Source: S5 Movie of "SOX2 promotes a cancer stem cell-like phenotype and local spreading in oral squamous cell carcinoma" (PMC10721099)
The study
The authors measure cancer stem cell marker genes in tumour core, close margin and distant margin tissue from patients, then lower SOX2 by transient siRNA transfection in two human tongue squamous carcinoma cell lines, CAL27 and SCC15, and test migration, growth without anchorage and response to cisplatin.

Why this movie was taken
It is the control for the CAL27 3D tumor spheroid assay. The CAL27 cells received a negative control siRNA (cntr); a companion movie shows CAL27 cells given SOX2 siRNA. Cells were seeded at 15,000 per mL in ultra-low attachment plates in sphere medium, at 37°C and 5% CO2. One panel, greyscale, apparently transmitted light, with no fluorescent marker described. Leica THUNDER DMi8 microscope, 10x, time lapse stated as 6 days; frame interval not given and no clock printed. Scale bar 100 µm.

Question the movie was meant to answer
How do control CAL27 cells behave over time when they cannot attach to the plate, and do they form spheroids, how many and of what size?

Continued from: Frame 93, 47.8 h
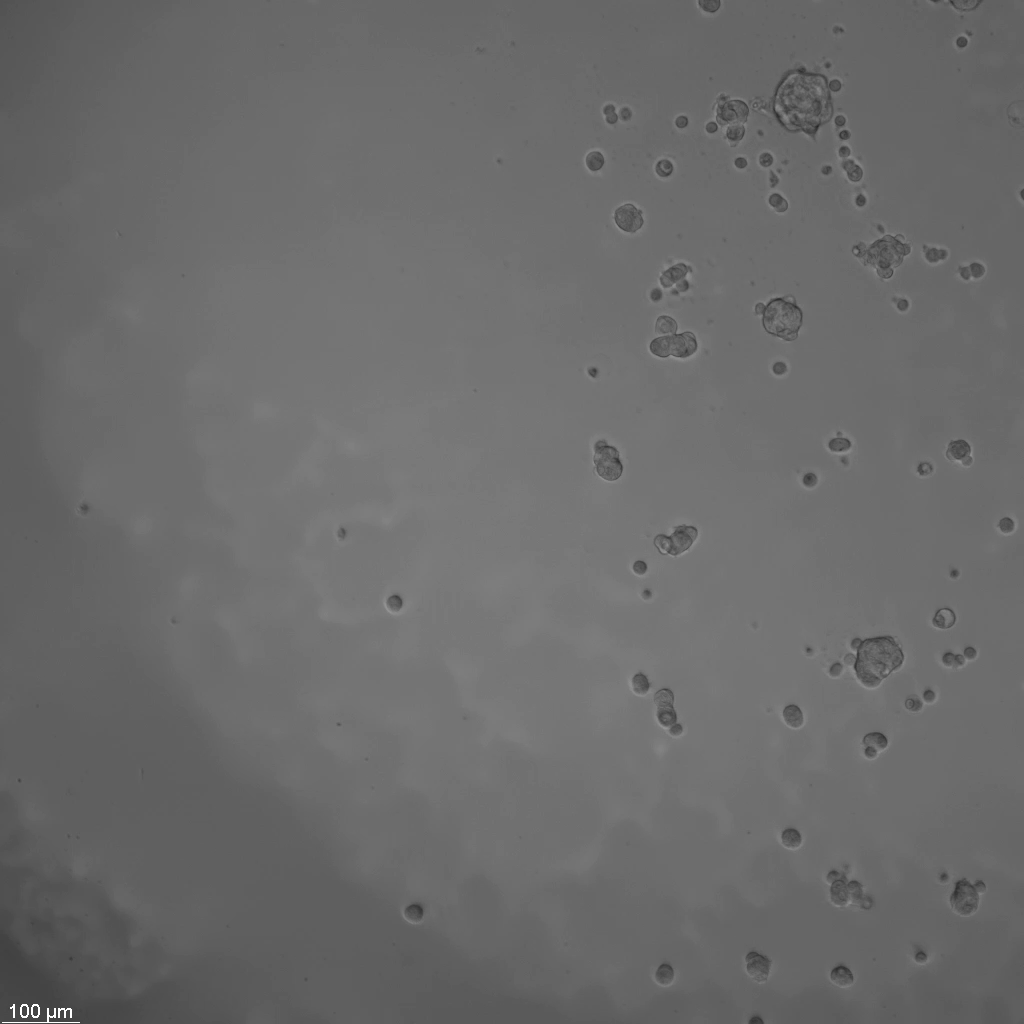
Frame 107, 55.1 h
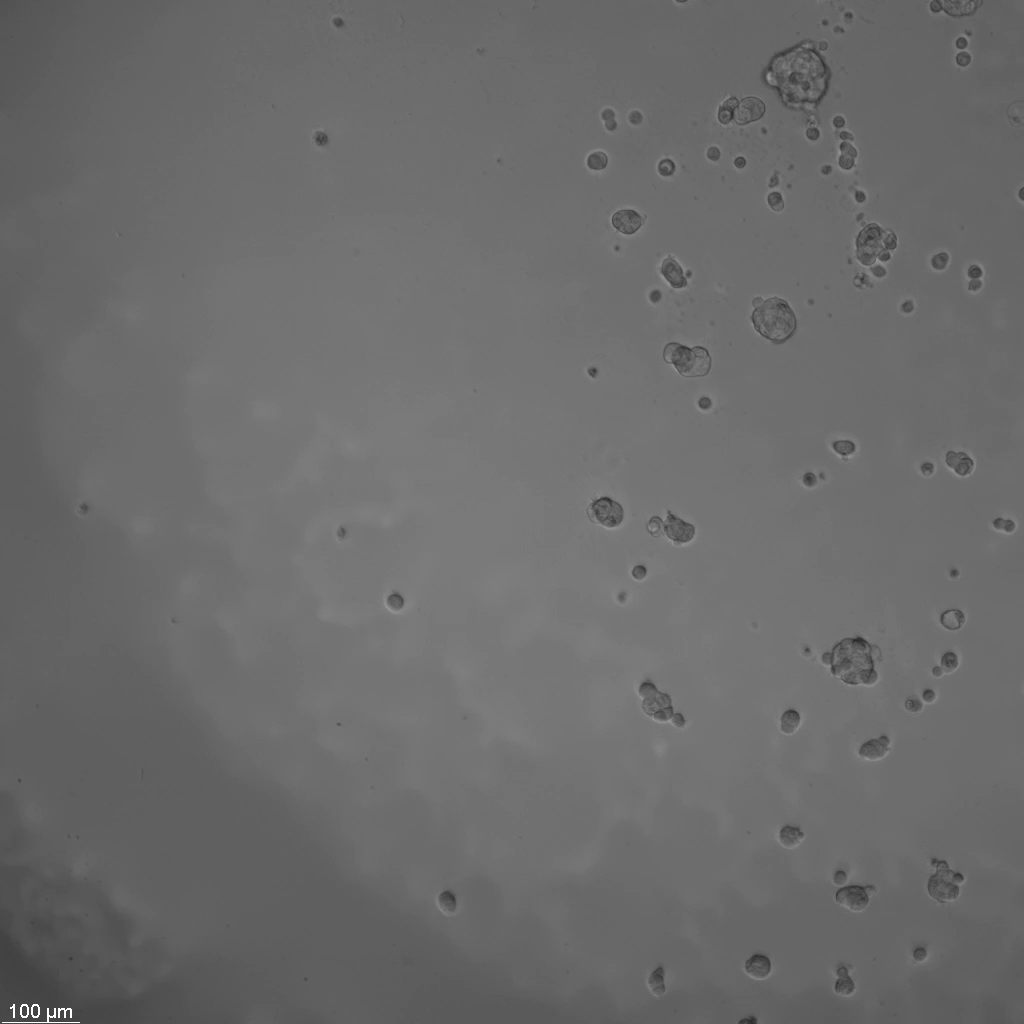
The CAL27 cells keep trading open for compact shapes, and loosening now reaches a large aggregate: the lower spheroid went from smooth to knobbly by about 50 h and stayed so, with cells bulging but no clear break-up. Higher cortical tension in surface cells or weaker cadherin contacts could do this. Elsewhere, a two-lobed body lingered until 54.1 h, then appeared rounded within an hour, by fast closure or by turning end-on. The open chain lowest in the field had drawn into an oval, and a single cell joined the neighbouring column at around 53-54 h.

Aggregates also seem to discard weak material: a rosette tightened while leaving ragged debris beside it, and pale bodies separated from another cluster by about 51.5 h. Yet an isolated, thin-rimmed cell persisted throughout, so a swollen or vacuolated look need not mean quick lysis.

One single outline became a doublet of visibly smaller bodies from about 52.5 h. It had shown the same two lobes at 32-34 h before closing, so a compacted pair reopening fits at least as well as a division. The fused spheroid, still near 80 µm, has lost its smooth rim, so any flattened outer layer was temporary.

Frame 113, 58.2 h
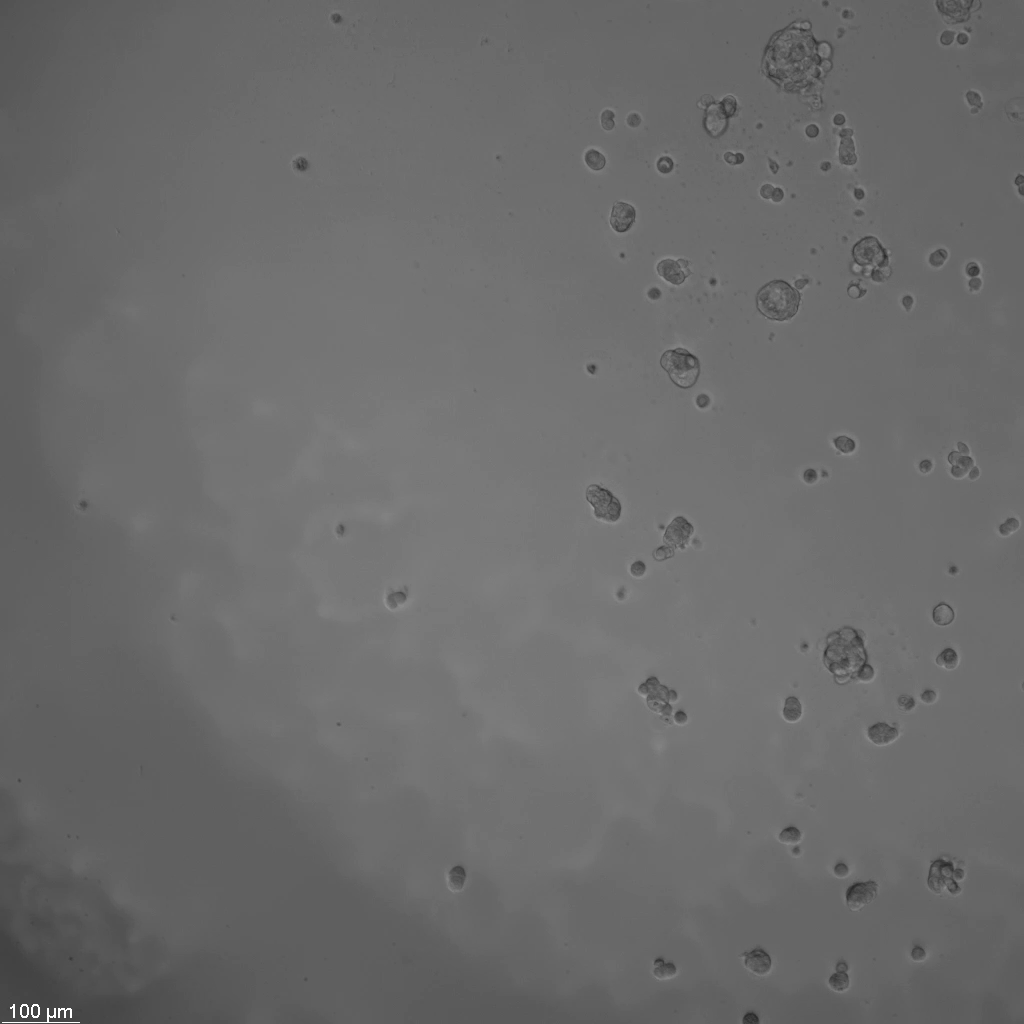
The CAL27 cells are still tightening some groups while opening others, and an isolated cell is dividing without attachment. This cell on the sparse side of the field had enlarged from about 17 to 23 µm while alone, so it grew without neighbours. It was smooth and round at 57.2 h with a bar across its middle, probably a metaphase plate. By 57.7 h it had ragged lobes, and now it has two main lobes with a cleft between them and small blebs around them. Mitotic cells often bleb at the poles during cytokinesis, so division fits better than apoptosis, although two lasting daughters are not yet shown. Another isolated round cell, among the small bodies below the large lower spheroid, showed a similar bar at 57.2 h and may be entering division too.

A lobed cluster folded into one outline by about 56.7 h, keeping a pale, thin-rimmed dome, so swollen-looking parts can stay within a cohesive group. Meanwhile an oval cluster elongated and became lobed, the former triangle opened into about five bodies, and a column turned into a rosette and lost contact with its end cell. Uneven cortical tension or weak cadherin contacts could explain these opposite changes.

The fused spheroid, still 80-90 µm, now carries pale bulging bodies on one side; the lower one stays knobbly. Neither shows clear growth.

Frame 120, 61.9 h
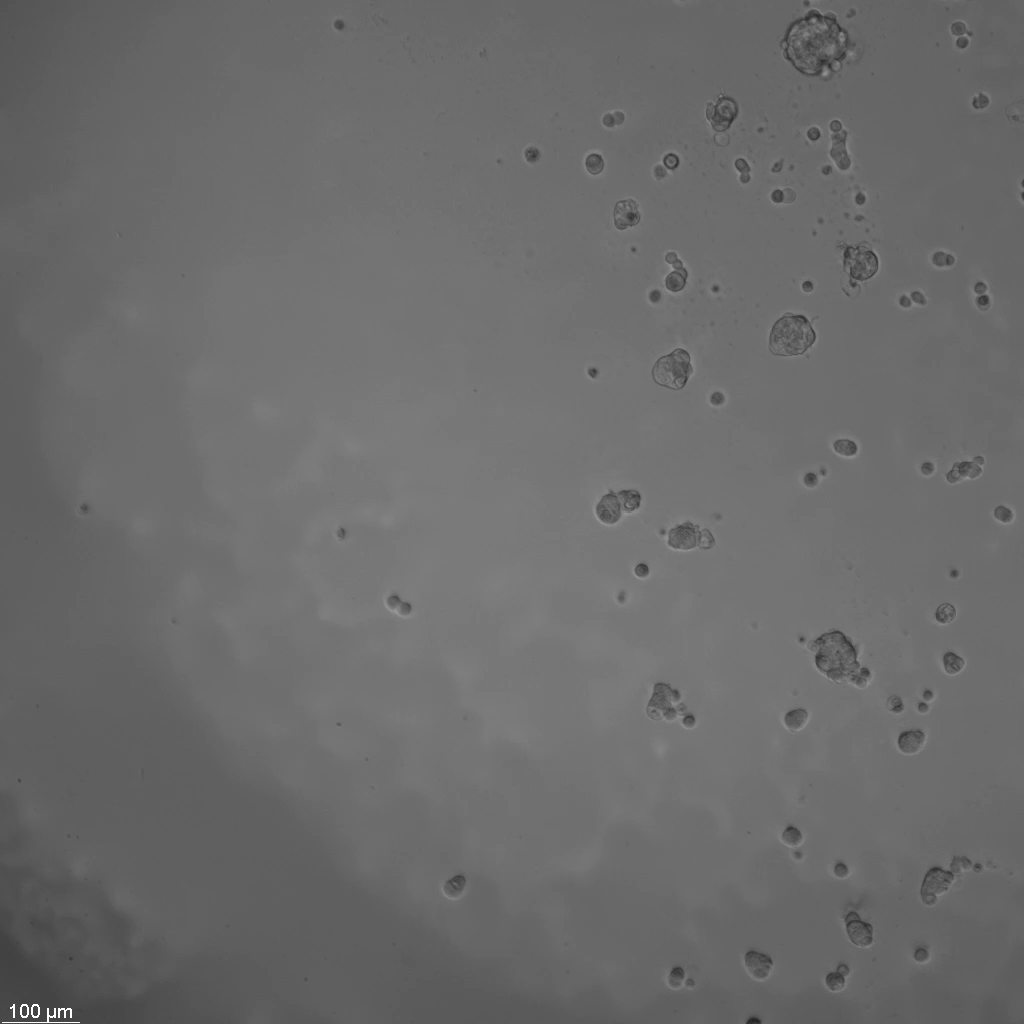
Two isolated CAL27 cells have divided without attachment. The blebbing cell on the sparse side had become two clean, round, roughly equal cells by 58.7 h. They pressed into a peanut shape at 59.8-60.8 h and are distinct again now, so the contact between sisters is already changing. The second cell, which carried a bar at 57.2 h, elongated at 58.2 h and gave two smaller round bodies by 58.7 h that have stayed paired for over 3 h. In both, one round cell split in about 1.5 h, which fits mitosis far better than a pair turning. Loss of anchorage therefore does not stop the cycle in every cell.

Among the clusters, cohesion is still shifting. One elongated cluster resolved by 60.3 h into two rounded, touching bodies, so contacts probably tightened within each half as the bridge between them weakened. The lower large spheroid drew its bulges into a more compact mass while the satellite cell beside it became ragged, perhaps dying. A smooth spheroid turned angular, and the fused one stays near 80-85 µm with small knobs around it. The isolated thin-rimmed cell is slightly smaller and has regained inner texture, favouring recoverable swelling, though dying remains possible.

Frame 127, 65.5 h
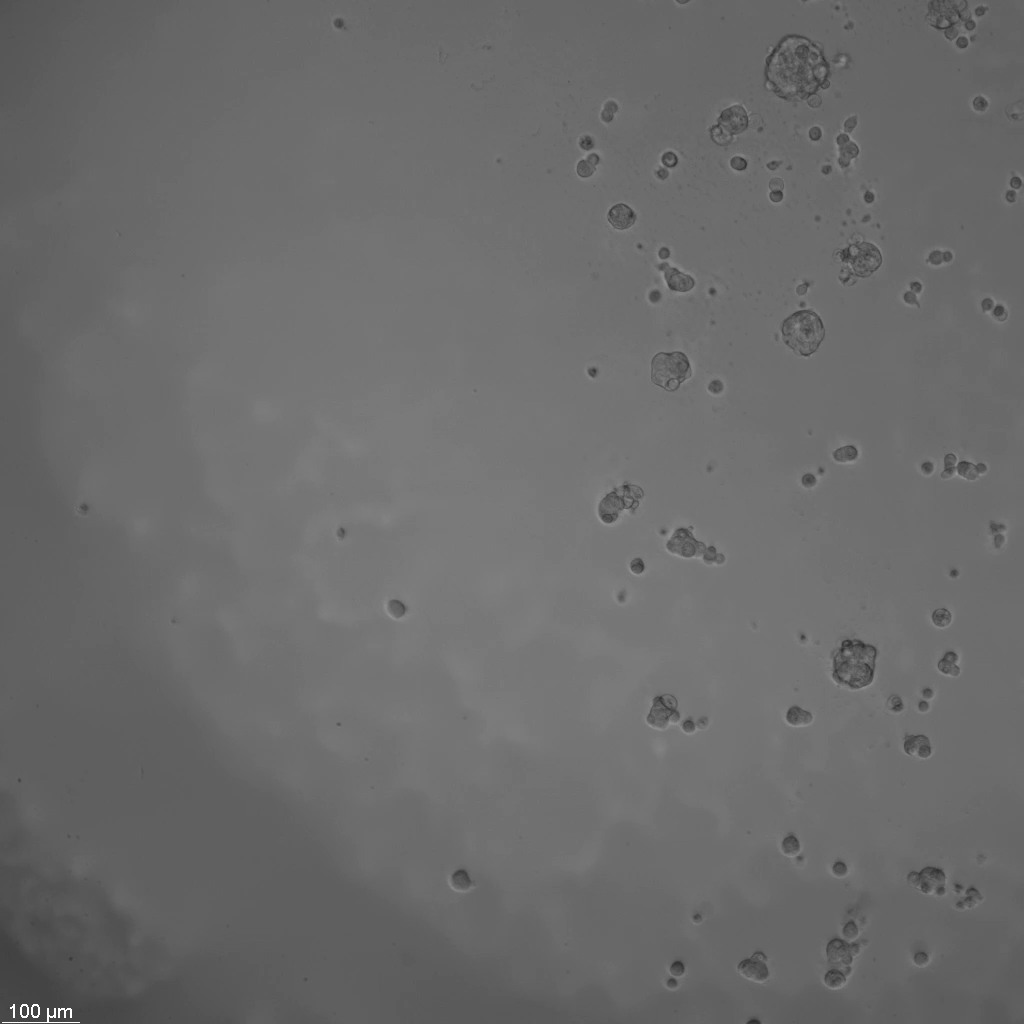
The large CAL27 spheroids are tightening again while small groups come apart. The lower spheroid kept its satellite cells as a bulge until about 63.4 h, then became a blocky, compact body by 64.5 h with that bulge gone, so the ragged satellite was probably absorbed rather than lost, though rotation could hide it. At about 60 µm, it shows no net growth. The angular spheroid rounded by 62.4 h, and the fused one regained a smoother rim only in the last half hour, consistent with renewed cortical tension and shifting surface cells.

The isolated pair that probably came from division closed into one oval by 65.0 h; the daughters may have strengthened their contact, or turned end-on.

Elsewhere, the elongated cluster low in the field became a lumpy rosette, separate from a string of small bodies, and an isolated oval body turned ragged by 64.5 h and stayed so. Fragmentation, loosening or division remain possible. A new aggregate drifted in at the upper edge by 64.5 h, so counts here partly reflect movement.

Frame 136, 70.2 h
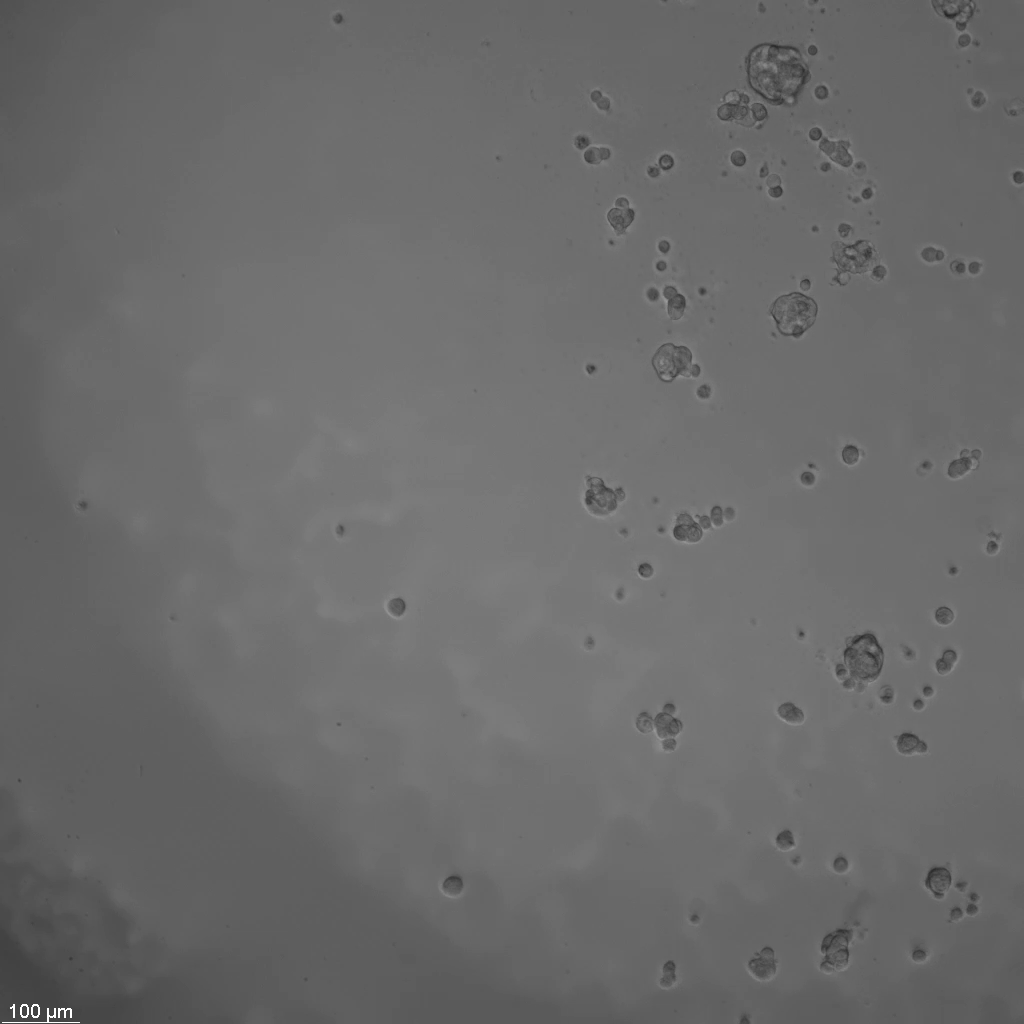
The CAL27 cells keep exchanging cohesion in both directions, and the lower large spheroid now appears to give cells back. It bulged on one side by 67.6 h, turned lobed by 68.6 h, then became a smooth oval core of roughly 50 by 65 µm with several rounded cells beside it. Cells it took in earlier were probably never fully integrated: weak cadherin contacts could let a tightening core squeeze them out, though rotation may expose some.

Beside the fused spheroid, a compact cluster opened into about six rounded bodies, and a smooth spheroid below them became ragged, through loosening or cell death. In contrast, the lowest column merged into one lumpy mass by about 68.6 h, and a nearby rosette became a compact, rimmed body.

The daughter pair on the sparse side has shown one round outline since about 66 h, now near 25 µm, close to the size of the mother cell. The daughters had stayed distinct for about 6 h, so the likeliest reading is that they compacted against each other as pairs did on the first day; an end-on view or late fusion through an unfinished cytokinesis cannot be excluded. The fused spheroid stays near 80 µm, still without clear growth, though patchier inside.

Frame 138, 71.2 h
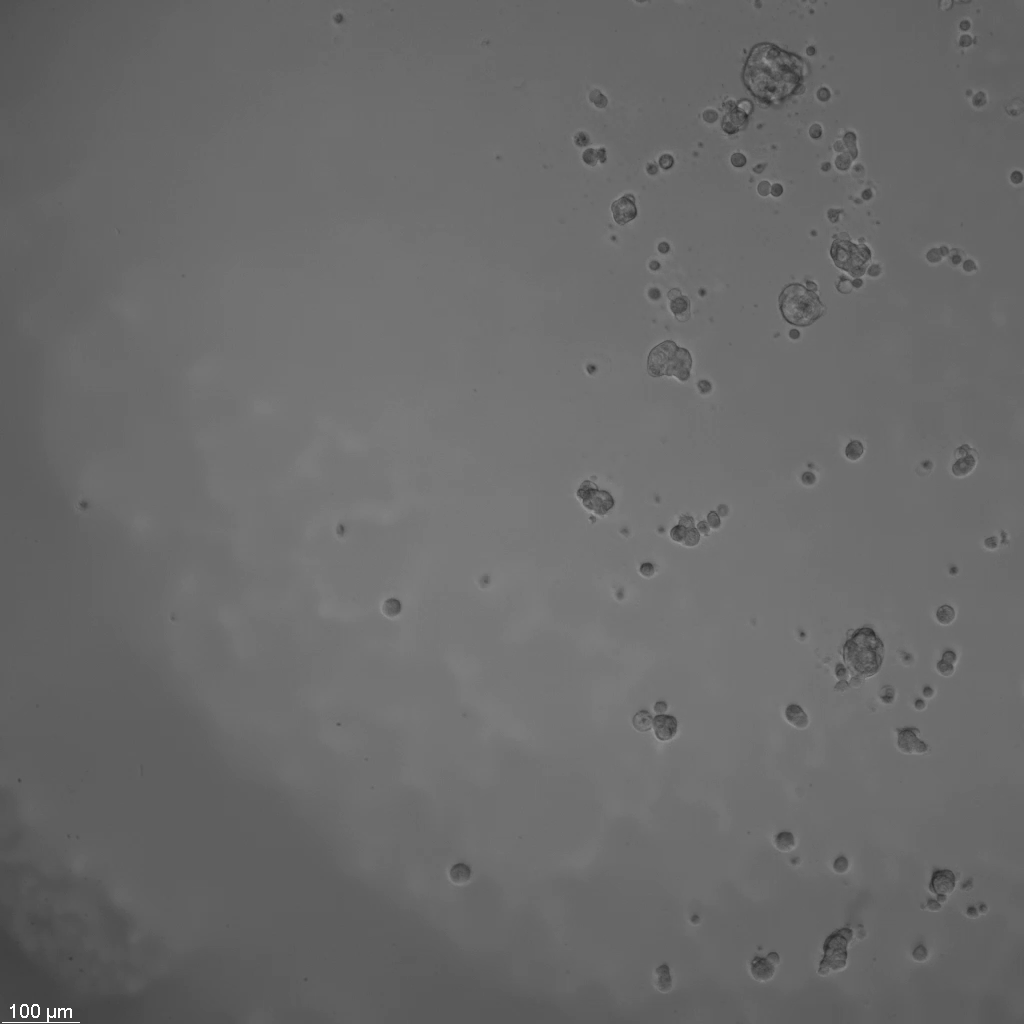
The CAL27 cells are mostly re-tightening, so the opening seen at 70.2 h was reversible. The cluster beside the fused spheroid had drawn its rounded bodies into one mass by 70.7 h, leaving one cell outside by 71.2 h. The spheroid that had turned ragged regained a defined outline, with satellites still beside it. That weakens my suggestion that it was dying, although some cells within it may be. Closure this fast suggests that contacts survived and cortical tension pulled the cells back together, since rebuilding junctions from nothing would probably take longer.

Other spheroids exchange cells at the margin. One round spheroid seems to have gained a cell on one side while a small body emerged opposite and separated, though rotation could mimic part of this. The two-lobed spheroid below it drew in its attached cell as a lobe. The lower large spheroid is rounder with fewer satellites, probably recaptured or hidden. The fused spheroid remains near 80 µm, so remodelling still brings no clear growth.

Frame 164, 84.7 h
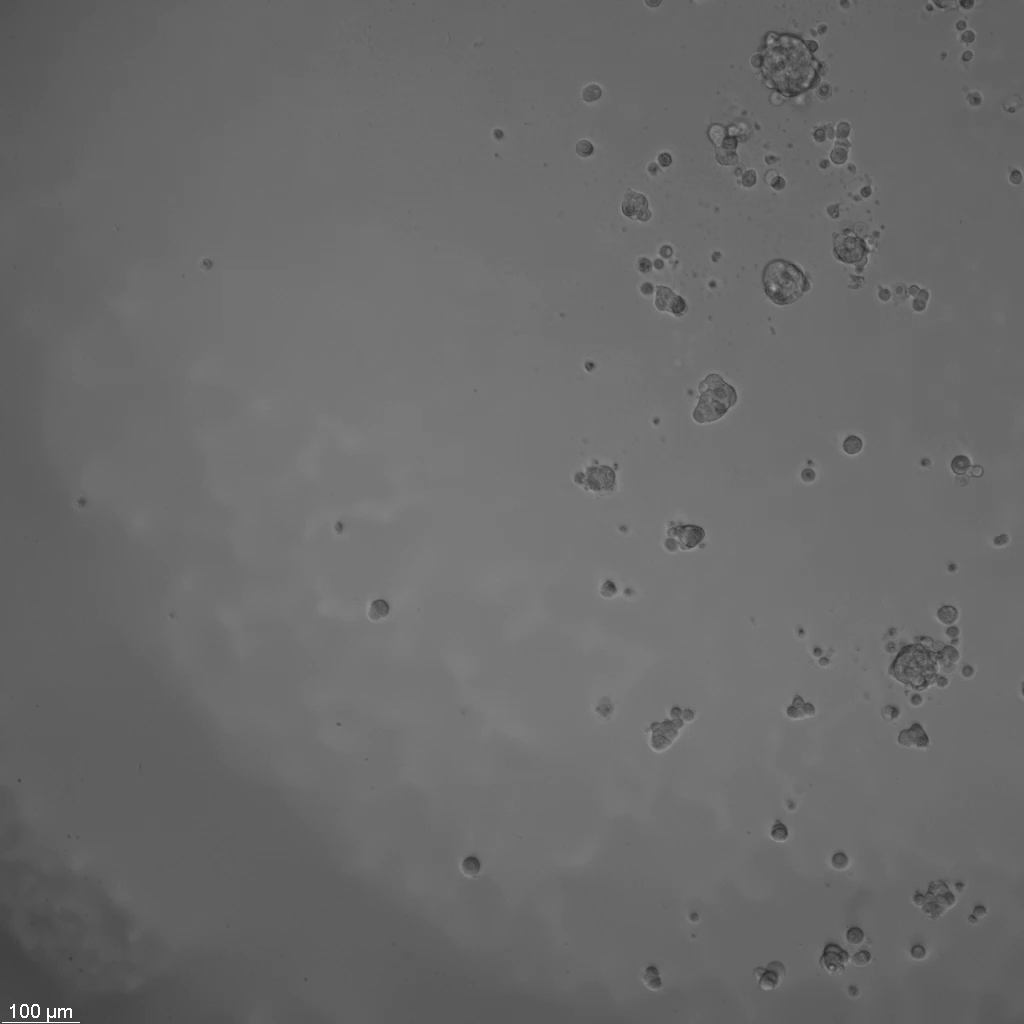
The CAL27 aggregates are shedding and rearranging surface cells again. The lower large spheroid lost its smooth outline by 73.3 h, became deeply lobed by 75.9 h and was ringed by small bodies from 78 h. By 82.7 h it had a rounder core, still near 60 µm, touching neighbours it had moved toward. Loosening, local capture and some death may all contribute. The fused spheroid stays near 80-85 µm but is knobbly, and the cluster beside it has reopened with pale, swollen bodies, so its earlier closure was temporary.

The two-lobed spheroid kept a cleft through at least 82.7 h, so contact alone does not ensure rounding; stiff lobes or limited cell exchange could hold it open.

One isolated body looked like two unequal cells at 78.5-80.1 h, then returned to one round outline by 84.7 h: reversible blebbing or a compacted pair opening and closing. The daughter pair on the sparse side did the reverse, swelling on one side from about 81.6 h and showing two unequal lobes now, so its daughters probably remain two cells with a changeable contact. In contrast, a pale cell detached from a cluster and faded to a ghost by 84.7 h, favouring lysis.

